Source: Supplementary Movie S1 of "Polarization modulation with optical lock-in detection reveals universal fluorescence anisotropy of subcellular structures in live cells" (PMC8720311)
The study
The authors develop OLID-SDOM, which rotates the polarization of the excitation light, extracts the fluorescence that varies at the modulation frequency, and reconstructs super-resolved images with dipole orientation. They try it on several subcellular structures in yeast, cultured mammalian cells and neurons.

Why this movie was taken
It is the conventional widefield version of a time-lapse of dendritic spines; a companion movie shows the OLID-SDOM version. Live cultured hippocampal neurons (species not stated) were stained with DiI, a lipophilic membrane tracer, at 1 µM for 20 min, washed and imaged in culture medium. No drug or stimulus is mentioned. Single greyscale panel: brighter means more DiI fluorescence; orientation is not displayed. The printed clock runs from 0 to 29 s over 30 frames, so about 1 s per frame. Scale bar 5 µm. The match to Movie S1 rests on caption and file order.

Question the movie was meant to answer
Do the dendritic spines of living neurons change in shape, size or position over about half a minute, and if so where and how?

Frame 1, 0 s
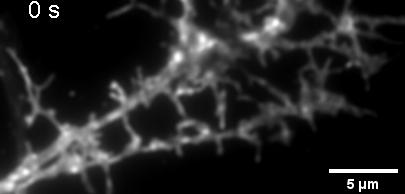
These hippocampal neurites carry many fine membrane protrusions, the kind of surface a neuron uses to find and hold synaptic partners. Two main processes diverge from a shared bundle, each a fraction of a micrometre to about a micrometre wide. They bear slender, filopodium-like extensions and a few stubby or knob-tipped ones that resemble spines, including a forked protrusion about 2 µm long with rounded tips. Thin strands span the gap between the two processes, one process carries a small membrane loop, and the farther arbor widens into sheet-like patches with spiky edges, possibly growth-cone-like lamellae.

From other work, spines and filopodia are shaped by actin: polymerization pushes the membrane outward, while retrograde flow, myosin and disassembly pull it back, so shape can change within seconds. Mature spines with larger heads tend to be steadier than filopodia. The movie asks whether that remodelling appears within half a minute without an added stimulus.

DiI reports membrane, not actin or synapses, so spine identity and contact with a partner remain inferred. The brightest spots probably mark stacked or folded membrane, or internalized dye. The membranes look continuous, without widespread beading, which argues against gross damage; motility cannot be judged from one frame.

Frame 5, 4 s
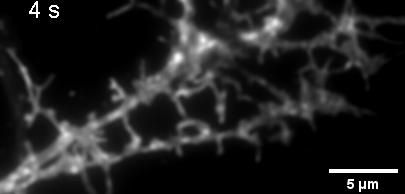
The neurites are already remodelling their finest protrusions within four seconds and without any added stimulus, while the shafts that bear them stay put. A beaded protrusion hanging from the upper process starts with its tip so close to the lower process that widefield resolves no clear gap, though the sharper companion movie shows a narrow one. It then draws back by roughly 0.4 µm, mostly in the last second, and the gap opens. A thin filopodium on the opposite side of that process stands more upright and lengthens by nearly half a micrometre. The forked, spine-like protrusion keeps its base, but its rounded tips become narrower and more angular, so the motion is concentrated at its ends.

Extension and retraction on the same neurite argue against simple stage drift and fit locally controlled actin turnover, with polymerization probably winning at one tip and disassembly or retrograde flow at another. Tilting out of focus could mimic some of the shortening. The membrane loop and most bridging strands persist, perhaps because adhesions hold them, though DiI cannot show this.

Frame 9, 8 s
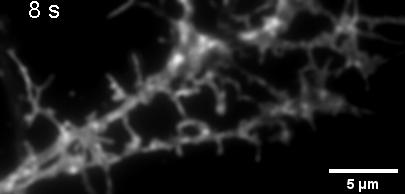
The upper neurite keeps pushing out some protrusions while drawing in another, so each tip seems to be regulated separately. Its thin filopodium lengthens by roughly half a micrometre and swings toward the forked protrusion, carrying its tip about 0.8 µm in all; the largest length gain, between 5 and 6 s, comes as a ragged membrane bulge beside its base withdraws. The filopodium was faint at 5 s, so part of the gain may be tilting into focus rather than growth. The forked protrusion's outer arm sharpens and advances 0.3 to 0.4 µm, behaving more like a filopodium than a stable spine head. A finger where the two processes diverge also lengthens by about half a micrometre into the gap.

The hanging protrusion retracts steadily by another 0.6 µm or so, ending in a compact bulb that stays distinct, which makes defocus a less likely explanation than true withdrawal. Its pace, about 0.15 µm per second, is some sixty times the net actin retrograde flow measured in spines of cultured hippocampal neurons (PMC2771285), so slow flow alone is unlikely; rapid disassembly, or elastic recoil of membrane, probably contributes. Meanwhile the short protrusions and membrane loop of the lower process barely change.

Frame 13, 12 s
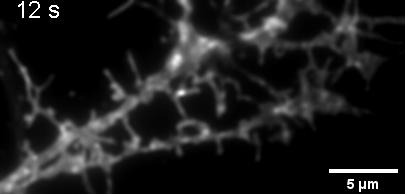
The upper neurite is now concentrating membrane at one point while its neighbouring tips keep moving. At the base of a short side protrusion, beside the strand bridging to the lower process, DiI signal that was spread over about a micrometre of the shaft tightens second by second into a bright focus about half that long, and its peak rises by roughly half, while the protrusion's length barely changes. Membrane is probably folding, stacking or turning edge-on there, or a dye-laden vesicle is gathering. A similar brief focus formed at the same place at 2 to 3 s and spread out again, so this spot seems to fold repeatedly. DiI cannot separate these causes, and a slight change in height could add to the brightening.

The forked protrusion's outer arm gains another 0.4 µm or so, and the filopodium beside it leans further toward it, mainly between 9 and 10 s, so pivoting outweighs lengthening. In the farther arbor, a spiky patch fills out into a smoother triangular sheet, which would fit branched actin spreading membrane between filopodia. The hanging protrusion's retraction has stalled, showing that withdrawal comes in bouts. The membrane loop holds.

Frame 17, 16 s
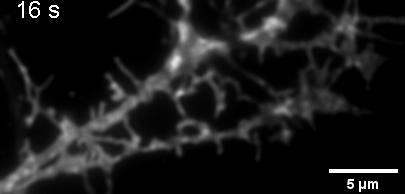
The two neurites are now joining membrane across the gap, and both sides contribute. The finger where the processes diverge barely advances until 14 s, while a small spur on the lower process grows out toward it. The remaining few tenths of a micrometre fill between 14 and 16 s to form a continuous-looking bridge. Actin polymerization probably drives the approach, though straightening or tilting into focus may contribute at the end. In cultured hippocampal neurons, dendritic filopodia also meet each other and form adhesive contacts that are not synapses (PMC3788765); here DiI and widefield resolution cannot tell adhesion from overlap.

On its opposite side the upper neurite raises a new filopodium beside a short, stable one. It is absent at 14 s, faint at 15 s and about 1 µm long at 16 s, so it either sprouted very quickly or swung up into focus.

The forked protrusion's outer arm advances slightly to 14 s, then loses about 0.4 µm. Its neighbouring filopodium makes its largest swing, carrying its tip about 0.9 µm toward the fork by 15 s with little lengthening. The bright focus has dimmed by about a fifth beyond the general fading of the dye but stays compact, so the membrane concentration is only partly relaxing.

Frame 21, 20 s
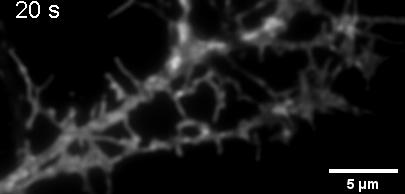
The upper neurite reverses an earlier withdrawal and reshapes its membrane at several points. The hanging protrusion, stalled since about 8 s, sends out a thin taper that regains about 0.4 µm toward the lower process, while the bulb it had retracted into loses signal much faster than the dye fades. Membrane held in the bulb is probably being drawn into the new tip as actin reassembles, though tilt could contribute. Where the two processes diverge, a broad surface bulge narrows to a point by 18 s, dims at 19 s, and by 20 s is replaced by a knob-tipped extension reaching 0.6 to 0.7 µm farther out. The knob becomes distinct within one second, so an existing protrusion may have swung into focus, and its spine-like outline is no evidence of a mature spine.

On the facing side, the ribbed membrane folds beside the gap merge into a smoother sheet, perhaps by lamellar spreading. The forked protrusion loses its side lobe and becomes a single taper, again more like a filopodium than a spine.

The filopodium that appeared by 16 s persists and lengthens by about 0.4 µm, making a passing focus artefact less likely, and its short neighbour starts to lean toward it. The bridge holds, and DiI signal rises where it lands on the lower process.

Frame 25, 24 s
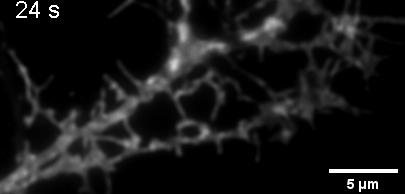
The upper neurite brings two of its outer protrusions together while other tips draw back. The filopodium that appeared by 16 s lengthens by about 0.4 µm, and the short filopodium beside it leans over until its tip meets the longer one partway along, by 21 to 22 s, leaving a small arch with two separate bases. Actin assembly probably drives the growth, and adhesion could hold the meeting point, though overlap would look the same. The long filopodium nearer the fork shortens by about 0.3 µm, so advance and withdrawal still coexist.

DiI signal keeps rising where the bridge lands on the lower process, to more than half above its level at 12 s once general fading is allowed for. Membrane is probably spreading or folding at the contact, although turning edge-on would also brighten it.

Where the processes diverge, the smoothed sheet gathers into cords, while the membrane-free window beside it widens only slightly. The smoothing seen at 20 s was therefore temporary. The triangular sheet in the farther arbor also breaks into thin spikes.

A branch of the adjacent fine process pulls its tip in by 0.2 to 0.3 µm as it rounds into a bulb, consistent with retraction. The loop and bridge hold.

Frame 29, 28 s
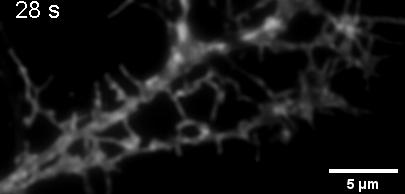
The upper neurite merges its paired outer filopodia into one stalk. The arch between the short filopodium and the newer, longer one closes between 25 and 27 s, and the joined protrusion stands upright with a bright knot at the old meeting point, its tip about 0.6 µm from where it was at 24 s. The two probably zip together by adhesion or by bundling of their actin, although sideways pivoting until they overlap would look alike. From 25 s a faint strand also appears between this stalk and the former knob-tipped protrusion. The longest filopodium nearby draws back by another 0.3 µm or so.

Farther along, at the swollen branch region, a bright DiI focus moves about half a micrometre toward the branch, mostly between 25 and 27 s. Allowing for general fading it keeps most of its brightness, which fits a dye-laden endosome or a membrane fold shifting intact better than one dispersing; DiI cannot separate these.

On the lower process, the short protrusions and loop hold, but signal at the bridge's landing site climbs by another quarter, so membrane is still gathering or folding there. Over 28 s, then, remodelling has stayed mostly in fine tips, sheet edges and contact points while the shafts remain in place, and which protrusions are true spines remains unproven.

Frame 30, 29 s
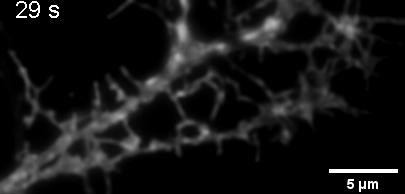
The neurites take only small steps in this last second, about as large as in other one-second intervals, so the system has neither stopped nor turned in a new direction. The longest filopodium on the upper neurite continues the withdrawal it began after 20 s, losing about 0.15 µm more. The merged upright filopodium keeps its place and looks more continuous toward its tip. The bridge dims midway but still looks joined, the brightened landing site persists, and the loop and short protrusions of the lower process hold.

Across the 29 s, the unstimulated neurites reshape individual protrusions and sheet edges by tenths of a micrometre up to about a micrometre, in bouts and in opposing directions, while the shafts stay put. Local actin turnover and contractility are the likely drivers, though DiI shows only membrane. The dye on stable membrane fades by about two fifths over the movie, so modest dimming is no evidence of membrane loss, and the light dose itself might affect motility. Much of this motion resembles filopodia, so how far mature spines themselves move remains open.

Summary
These neurites pair steady shafts with a restless fringe of fine membrane protrusions, which probably explore the space around them. In other neurons, actin polymerization, retrograde flow and disassembly set the length of such protrusions; DiI shows only the resulting membrane shape. Between 0 and 8 s, a hanging protrusion withdraws about 1 µm into a bulb, while a thin filopodium across the same neurite lengthens by about 1 µm. By 16 s that filopodium has pivoted toward the forked protrusion, a finger and a facing spur have met to bridge the two processes, and a new filopodium has emerged. From 16 to 21 s the hanging protrusion re-extends by about half a micrometre as its bulb empties. A short filopodium leans onto the new one by 22 s, and the two merge into one upright stalk by 27 s, while the long filopodium shortens. A sheet in the farther arbor fills out through about 19 s, then breaks into spikes by 24 s. The loop and short protrusions of the lower process hold throughout. Opposing movements on one neurite, with field drift below 0.05 µm, indicate local control.

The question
Partly answered. Individual protrusions change shape, length and angle by tenths of a micrometre to about 1 µm within seconds. Frames at 0 and 8 s show retraction and extension; 8 and 16 s show pivoting, bridging and a new filopodium; 16 and 21 s show re-extension; 24 and 28 s show merging. Most changes occur at tips, contact points and sheet edges, while shafts stay put. The authors' companion close-up calls the hanging protrusion a shrinking spine, yet it withdraws and regrows like a filopodium, and DiI marks no synapse, so true spine movement is unproven. Head volume cannot be measured reliably in widefield, tilt can mimic length change, and this is one field for 29 s in which stable membrane loses about two fifths of its signal.

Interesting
First, the bridge formed by 16 s still looks joined at 29 s, and DiI signal at its landing site roughly doubles over the movie relative to stable membrane. Adhesive spreading or folding at a new contact could explain this. Most contacts between dendritic filopodia in young hippocampal cultures last at least an hour (PMC3788765). The rise is clear, adhesion is not, because overlap looks similar. Two-colour labelling, fast volumetric imaging and adhesion markers would test it.

Second, the long filopodium's tip swings about 1.3 µm between 8 and 16 s, mostly from 12 to 15 s, with little lengthening. That is several degrees per second, broadly in line with rotation reported for growth-cone filopodia (about 0.016 Hz, cited in PMC8960877), where twisting of the actin core is one proposed cause. Fluid motion is an alternative. LifeAct imaging, myosin inhibition and fixed-cell controls would separate these.

Third, the lower process's short protrusions stay within about 0.1 µm while the upper neurite remodels. The two may differ in maturity, adhesion or axon–dendrite identity; the cause is unknown. MAP2, ankyrin-G and PSD-95 labelling after live imaging could identify them, and lower light doses would test whether illumination drives the motility.

